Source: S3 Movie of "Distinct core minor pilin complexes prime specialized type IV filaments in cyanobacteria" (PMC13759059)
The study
The authors study the minor pilins (low-abundance subunits of type IV pili, the retractable surface filaments) of the cyanobacterium Synechocystis sp. PCC 6803. They delete minor pilin genes and compare pili, motility, aggregation and DNA uptake with the wild type.

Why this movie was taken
It is one of seven example movies, one per strain, of pili on living cells. This strain lacks the minor pilin genes pilA7 and pilA8. Its major pilin, PilA1, carries a cysteine (T77C) so that it can be stained with the thiol-reactive dye Alexa Fluor 488 maleimide (green). Chlorophyll autofluorescence was recorded separately and marks the cells (presumably the red channel; the caption does not give the colours). Cells are immobilised on a 2% agar pad; confocal microscopy, single panel. Images were taken every 2 s for 10 s, with playback at 5x real time; file frames may repeat. The clock is printed at lower left. Scale bar 5 µm.

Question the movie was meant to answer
What do the labelled pili look like in this mutant, how many are there per cell, and do they change over 10 s?

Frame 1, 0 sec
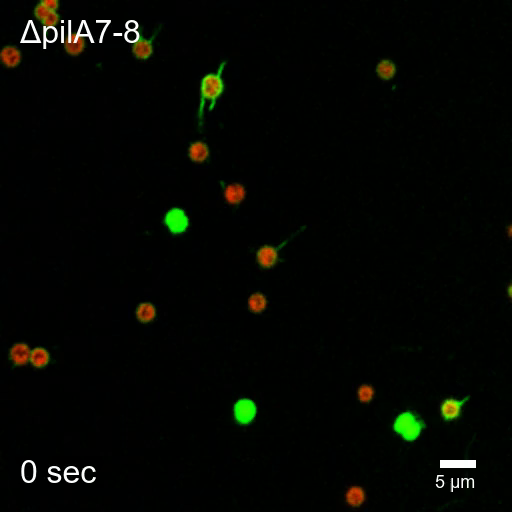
These *Synechocystis* cells can still build type IV pili without PilA7 and PilA8, but few cells display them at this moment. Each cell is a sphere about 2.5 µm across, filled with chlorophyll-bearing thylakoids. In type IV pilus systems generally, an envelope-spanning machine polymerises major pilin (here PilA1) from an inner-membrane pool, driven by the extension ATPase PilB; PilT drives retraction, returning subunits to the membrane. Minor pilins are thought to help start assembly and often sit at the tip. The dye marks PilA1-T77C on exposed fibres, so the movie can test whether losing this minor pilin pair changes fibre number, length or movement.

Most of the roughly twenty cells show only a thin PilA1 rim, which could be surface pilin, very short pili or nonspecific dye. A handful carry resolvable fibres: one strongly labelled cell has about three, and a cell near the centre has a single fibre about 5 µm long. Each could be a bundle, since light microscopy cannot separate adjacent pili, and fibres outside the optical section would be missed. A few bodies stain throughout, with no visible chlorophyll; these are probably dead, leaky cells whose internal thiols bound dye, and should not be counted as heavily piliated. A single frame cannot show retraction.

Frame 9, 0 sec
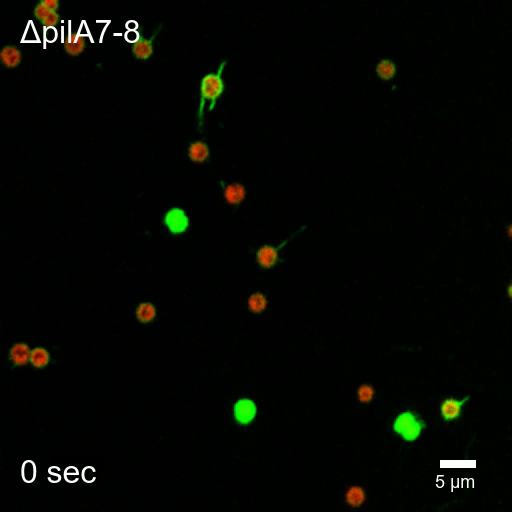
No biological time has passed: the clock still reads 0 sec and every cell and PilA1 fibre is unchanged, so this repeated exposure says nothing about whether the pili are static or dynamic.

The same moment does refine the earlier count. Some cells that seemed to have only a PilA1 rim also bear faint, short projections. The cell with the single long fibre has at least one weak stub elsewhere on its surface, and a neighbour carries a stub about 1 µm long. These could be short pili, pili caught partway through extension or retraction, or longer ones leaving the optical section. The most strongly labelled cell has fibres of unequal length, and its longest fades toward the free end, probably because it tilts out of focus or because fewer pili in a bundle reach that far. Assembly without PilA7 and PilA8 is therefore somewhat more widespread than the prominent fibres suggest.

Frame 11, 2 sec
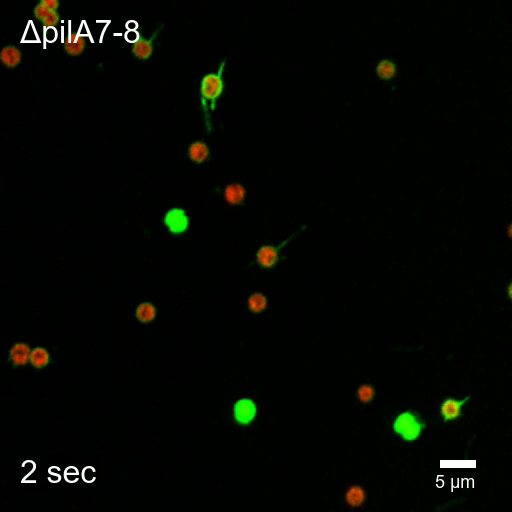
The PilA1 fibres now show their first movement: at least one pivots from its base, while the prominent fibres neither clearly grow nor shorten. On the most strongly labelled cell, the longest fibre swings about 15-20° toward its shorter neighbour, carrying its free end roughly 1 µm while keeping a similar length; the short neighbour also shifts slightly. The cell body stays put, so the fibre itself moved, probably a flexible filament anchored in the envelope and pushed by thermal motion or fluid.

The central cell's 5 µm fibre keeps its length and direction, perhaps because it touches the agar. In other bacteria, type IV pili can retract at around 1 µm/s, which would be obvious here after 2 s, so this fibre was not retracting fast. The nearby cell's 1 µm stub has faded to a weak spot at a new angle. Tilting out of the optical section fits best, but retraction remains possible. No cell has been pulled along, though one interval cannot establish a retraction defect.

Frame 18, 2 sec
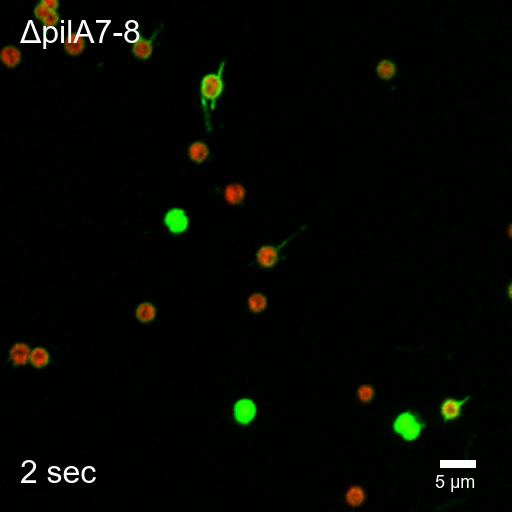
The clock still reads 2 sec and no PilA1 fibre or cell has changed, so this is the same exposure and adds nothing about extension or retraction.

The same moment does show PilA1 away from cell bodies. A faint, curved filament begins in open space beyond the small, strongly labelled cell. It can be followed past the printed scale bar, which hides part of it, then bends toward the lowest cell and leaves the field. The visible parts line up as one path at least 13 µm long, far longer than any attached fibre here, so it is probably a single long pilus or bundle, though separate pieces lying end to end are possible. Its upper end is free, while its other end is out of view. It may have broken off or been shed, or it may still belong to a cell outside this section or field. If detached, it can no longer be retracted or pull a cell, so it should not count toward pili per cell. The small cell itself carries a tapering fibre about 2 µm long and a short stub on the opposite side, so its pili do not all emerge from one site.

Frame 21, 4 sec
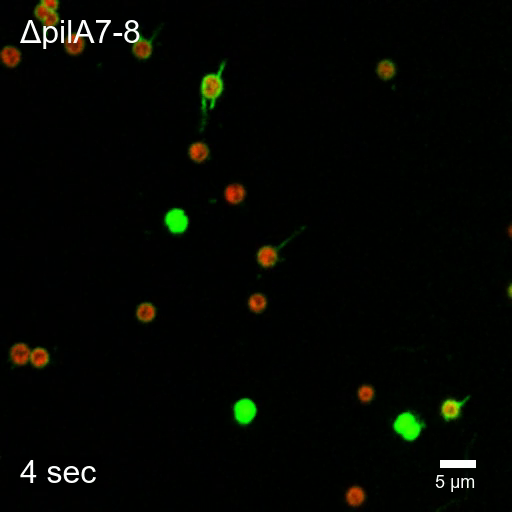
The longest PilA1 fibre on the most strongly labelled cell swings back, away from its short neighbour. It turns about 15° and its free end moves about 1 µm, while its length stays near 4-5 µm. Reversing direction without shortening fits passive swaying of a flexible, anchored filament better than motor-driven retraction, which should shorten it.

The cell whose 1 µm stub had faded now has a PilA1 spot about 1.5 µm off its surface, at a new angle. If this is the same fibre, its return weakens the retraction reading and favours tilting through the optical section, with the stretch near the cell out of focus. The central cell's weak side stub is similarly replaced by a spot at another angle, but its 5 µm fibre is unchanged, so it has shown no net extension or retraction over 4 s. The cell-free filament keeps its course and PilA1 signal, so it is probably lying on the agar rather than drifting in fluid. No cell has been displaced; short, faint pili could still be cycling unseen between exposures.

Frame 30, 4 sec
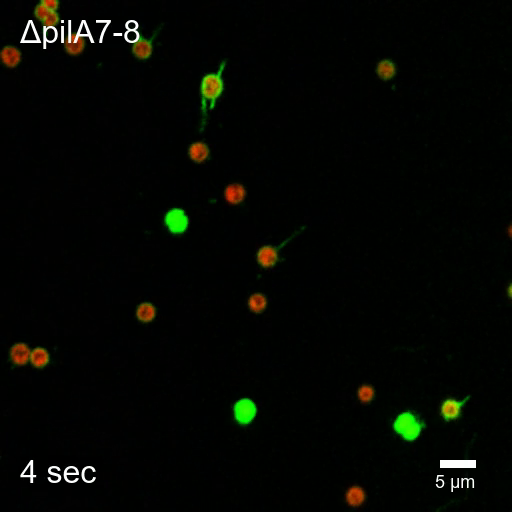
The clock still reads 4 sec and no cell or PilA1 fibre has changed, so this is the same exposure and adds nothing about extension or retraction.

The same moment does show that piliation differs sharply between cells of this one mutant strain. The two most strongly stained fibre-bearing cells, the most heavily labelled one and the small one, have PilA1 rims at least twice as bright as any other chlorophyll-bearing cell lying fully in view. Part of the rim may therefore be real surface pilin, perhaps pili lying against the envelope or pointing out of the optical section. The pairing is incomplete, because the central and uppermost fibre-bearing cells have rims little brighter than those of some cells without fibres. The two bright cells also stain more inside, so uneven dye access or entry could contribute. The heavily labelled cell has two fibres on one side and one of about 2.5 µm on the opposite side, so its assembly sites are not confined to one face. Its longest fibre looks broken and blurred toward the free end, which could reflect swaying during the scan as well as tilt.

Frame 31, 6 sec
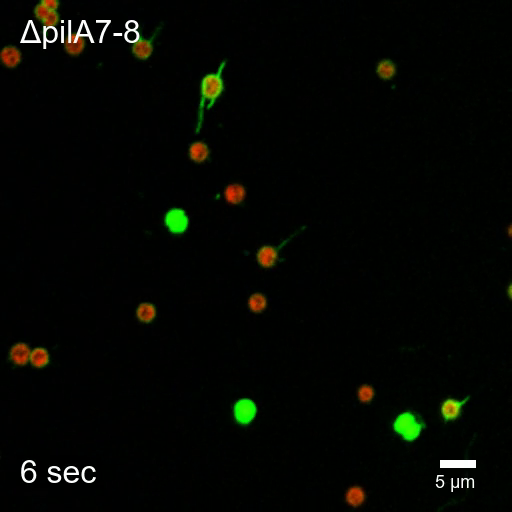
The longest PilA1 fibre on the most strongly labelled cell is continuous and sharp to its free end, still about 5 µm long, with its tip displaced by only about 0.6 µm. Recovery of the faint, broken stretch within 2 s means the fibre was intact, so tilt or swaying during the scan explains the gap. Its short neighbour now curves toward it; that bending fits a flexible filament moved by thermal motion or fluid, while the fibre on the opposite side holds still.

The PilA1 spot beside the cell that bore the 1 µm stub now lies about 1 µm from the surface, roughly 0.8 µm closer than at 4 s. Retraction could do this, but so could bending or tilting, since its connection to the cell is not visible. The central cell's 5 µm fibre still shows no net length change over 6 s, and no cell has been pulled.

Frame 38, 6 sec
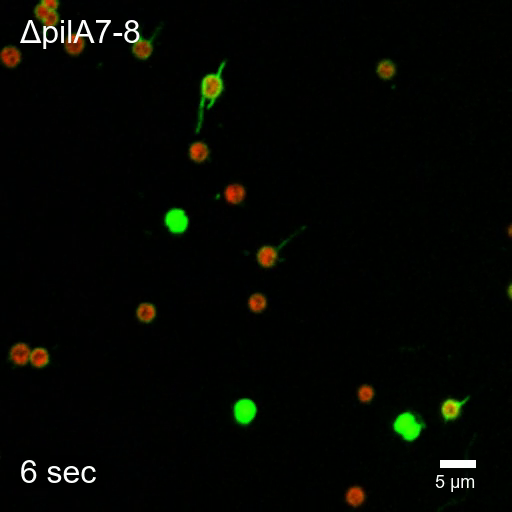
The clock still reads 6 sec and no cell or PilA1 fibre has changed, so this is the same exposure and adds nothing about extension or retraction.

The same moment does allow a firmer count for this mutant. Of about twenty chlorophyll-bearing cells, four carry clear attached fibres roughly 2 µm or longer: the heavily labelled cell with three, the central and small cells with one each, and the uppermost fibre-bearing cell with one and probably a second, partly hidden by the printed strain label. That is a minimum, because a single optical section misses pili pointing up or down. The touching pair, perhaps recently divided daughters, shows the difficulty: a faint PilA1 streak lies about 1 µm from one cell with no visible link to its surface, so it could be a pilus partly out of focus or a detached piece. In the paper's matching wild-type movie most cells carry several projections, so this field is clearly sparser. One field per strain still cannot establish how much of the difference is due to losing PilA7 and PilA8.

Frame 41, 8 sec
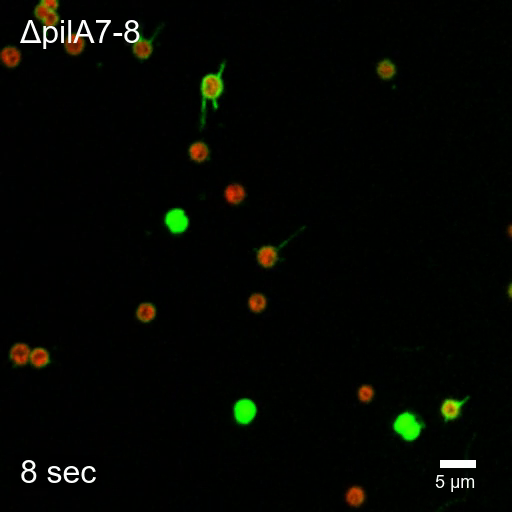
The piliated cells' PilA1 fibres keep swinging about their bases, and retraction still is not needed to explain it. On the most strongly labelled cell, the short fibre straightens and turns roughly 45° away from its long neighbour, moving its tip about 1 µm at similar length. The long fibre swings slightly the other way, toward it. Such uncoordinated motion suggests each filament is anchored separately and pushed by thermal motion or fluid. The long fibre looks about 0.5 µm shorter, but its end is dim and blurred again, as at 4 s before it recovered, so tilt is likelier than retraction.

If the faint haze now about 3 µm from the cell that bore the stub is the earlier PilA1 spot, it has moved outward, which weakens the retraction reading and makes a loose fragment or long, mostly out-of-focus fibre more plausible. The central cell's 5 µm fibre still shows no net length change over 8 s, and no cell has been pulled.

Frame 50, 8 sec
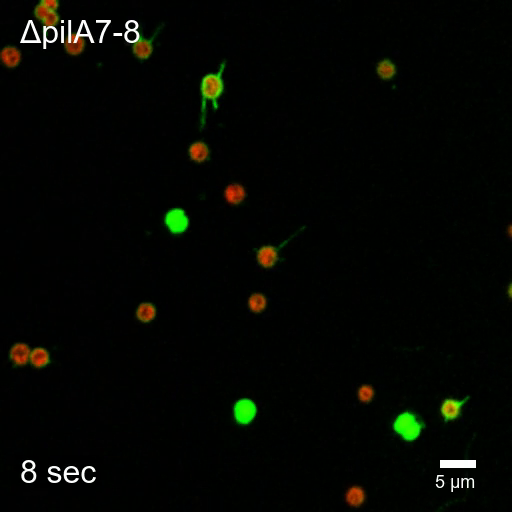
The clock still reads 8 sec and no cell or PilA1 fibre has changed, so this is the same exposure and adds nothing about extension or retraction.

The same moment does show that the cell-free PilA1 filament noted earlier is not the only one. Besides the long curved filament that runs from beyond the small piliated cell toward the lowest cell, a faint, separate strand about 4 µm long lies in the open space between the small cell and the central one, joined to no visible cell. Both are probably pili, or thin bundles, that broke off or were shed, although cells outside the optical section or field could still hold them. If detached, they mean that pili per cell underestimates how much fibre this mutant has assembled. Shear during staining and washing could detach pili in any strain, and the matching wild-type movie has many more cell-free pieces, so these strands do not show that losing PilA7 and PilA8 weakens anchoring.

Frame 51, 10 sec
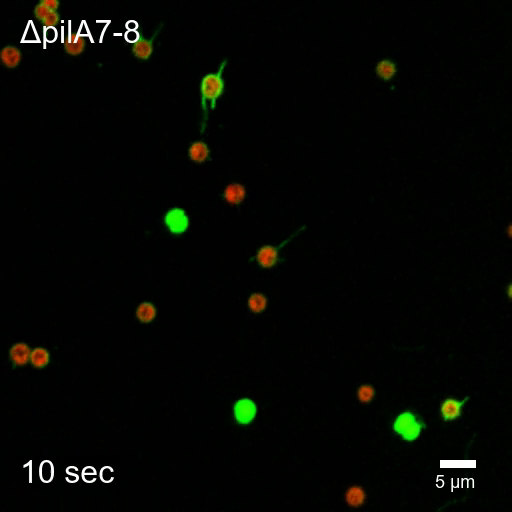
The mutant's PilA1 fibres keep swaying at their anchors, and over the full 10 s none of the prominent ones shows net retraction. On the most strongly labelled cell, the long fibre again reaches nearly 5 µm, so its apparent shortening at 8 s was probably tilt; its middle is now dim while the end is visible, as expected if the filament bends through the optical section. Its short neighbour swings back to lie nearly parallel. The central cell's 5 µm fibre is unchanged.

Short, faint pili are less certain. The central cell's projection opposite its long fibre is about 1 µm long and points much as it did at 2 s, after lying at other angles in between, so it is probably a mobile fibre crossing the optical section, not a newly extended one. The cell that bore the 1 µm stub again has a short PilA1 projection at its surface on that side, while the distant haze is gone; a fibre swinging back into focus fits, but new extension is possible. One of the touching cells loses a small stub. No cell has moved. The mutant therefore displays long, flexible pili on a few cells, but 10 s on agar cannot show whether PilA7 and PilA8 are needed for retraction.

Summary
*Synechocystis* lacking PilA7 and PilA8 still assembles PilA1 into surface fibres, and these fibres sway without any clear retraction over 10 s. In type IV pilus systems generally, PilB powers extension and PilT retraction, while core minor pilins form a tip complex that starts assembly (PMC12288463). At 0 s, most of about twenty chlorophyll-bearing cells show only a weak PilA1 rim, and four carry clear fibres of about 2-5 µm. On the most strongly labelled cell, the long fibre swings toward its short neighbour by 2 s and back by 4 s. It looks shorter at 8 s but regains its length at 10 s, so it probably tilted out of focus. The short neighbour turns outward at 8 s and returns by 10 s. The central cell's 5 µm fibre barely moves, while a faint projection on its opposite side changes angle from exposure to exposure, which favours a mobile fibre crossing the focus over new extension. No cell is displaced.

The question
The movie answers this partly. Appearance is clear: thin, flexible PilA1 fibres, straight or gently curved, emerge from more than one side of a cell (0 s, and 4-10 s on the most strongly labelled cell). Number is only a minimum: one cell has three clear fibres, one has one and probably a second, two have one each, a few have short stubs, and most have none resolved. A single optical section misses fibres, and each may be a bundle. Over 10 s the fibres change orientation and focus (compare 0, 2, 4, 8 and 10 s), but no prominent one shows net extension or retraction. Short, faint pili remain ambiguous. In the paper's matching wild-type movie, most cells carry several projections; counted the same way about 2 µm off the surface, they average about 1.6 per cell against about 0.6 here. The mutant field is therefore sparser, but it is one field per strain and the wild type stains more strongly. Prominent wild-type fibres also sway without obvious retraction, so its absence here is not evidence of a mutant defect.

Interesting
1. Two of the four fibre-bearing cells have PilA1 rims at least twice as bright as any other chlorophyll-bearing cell fully in view, and they also stain more inside; the other two have ordinary rims. Cells may differ in pilin export or assembly, or in dye access. I am confident of the variation in this section, but not of its cause. Z-stacks with a PilA1 expression reporter and a control strain without the cysteine would test it.

2. A cell-free filament, apparently one path at least 13 µm long from near the small piliated cell to the field edge near the lowest cell, and a separate 4 µm strand stay roughly in place through 10 s. They may be shed or sheared pili stuck to agar, so the mutant could assemble more fibre than cells retain. I am moderately sure they are pili, less sure they are detached. The wild-type movie has many more loose pieces, so shedding is not special to this mutant. Z-stacks, gentler washing and measuring PilA1 in the medium would help.

3. A stub's PilA1 signal lies at the cell surface at 0 s, apart from it at 4 s, closer at 6 s, perhaps about 3 µm away at 8 s, and a short projection is back at the surface at 10 s. A fibre tilting through the focus explains this most simply, but a breaking pilus followed by a new one is possible; confidence is low. Faster volumetric imaging, including a *pilT* mutant, could separate breakage, tilting and retraction.

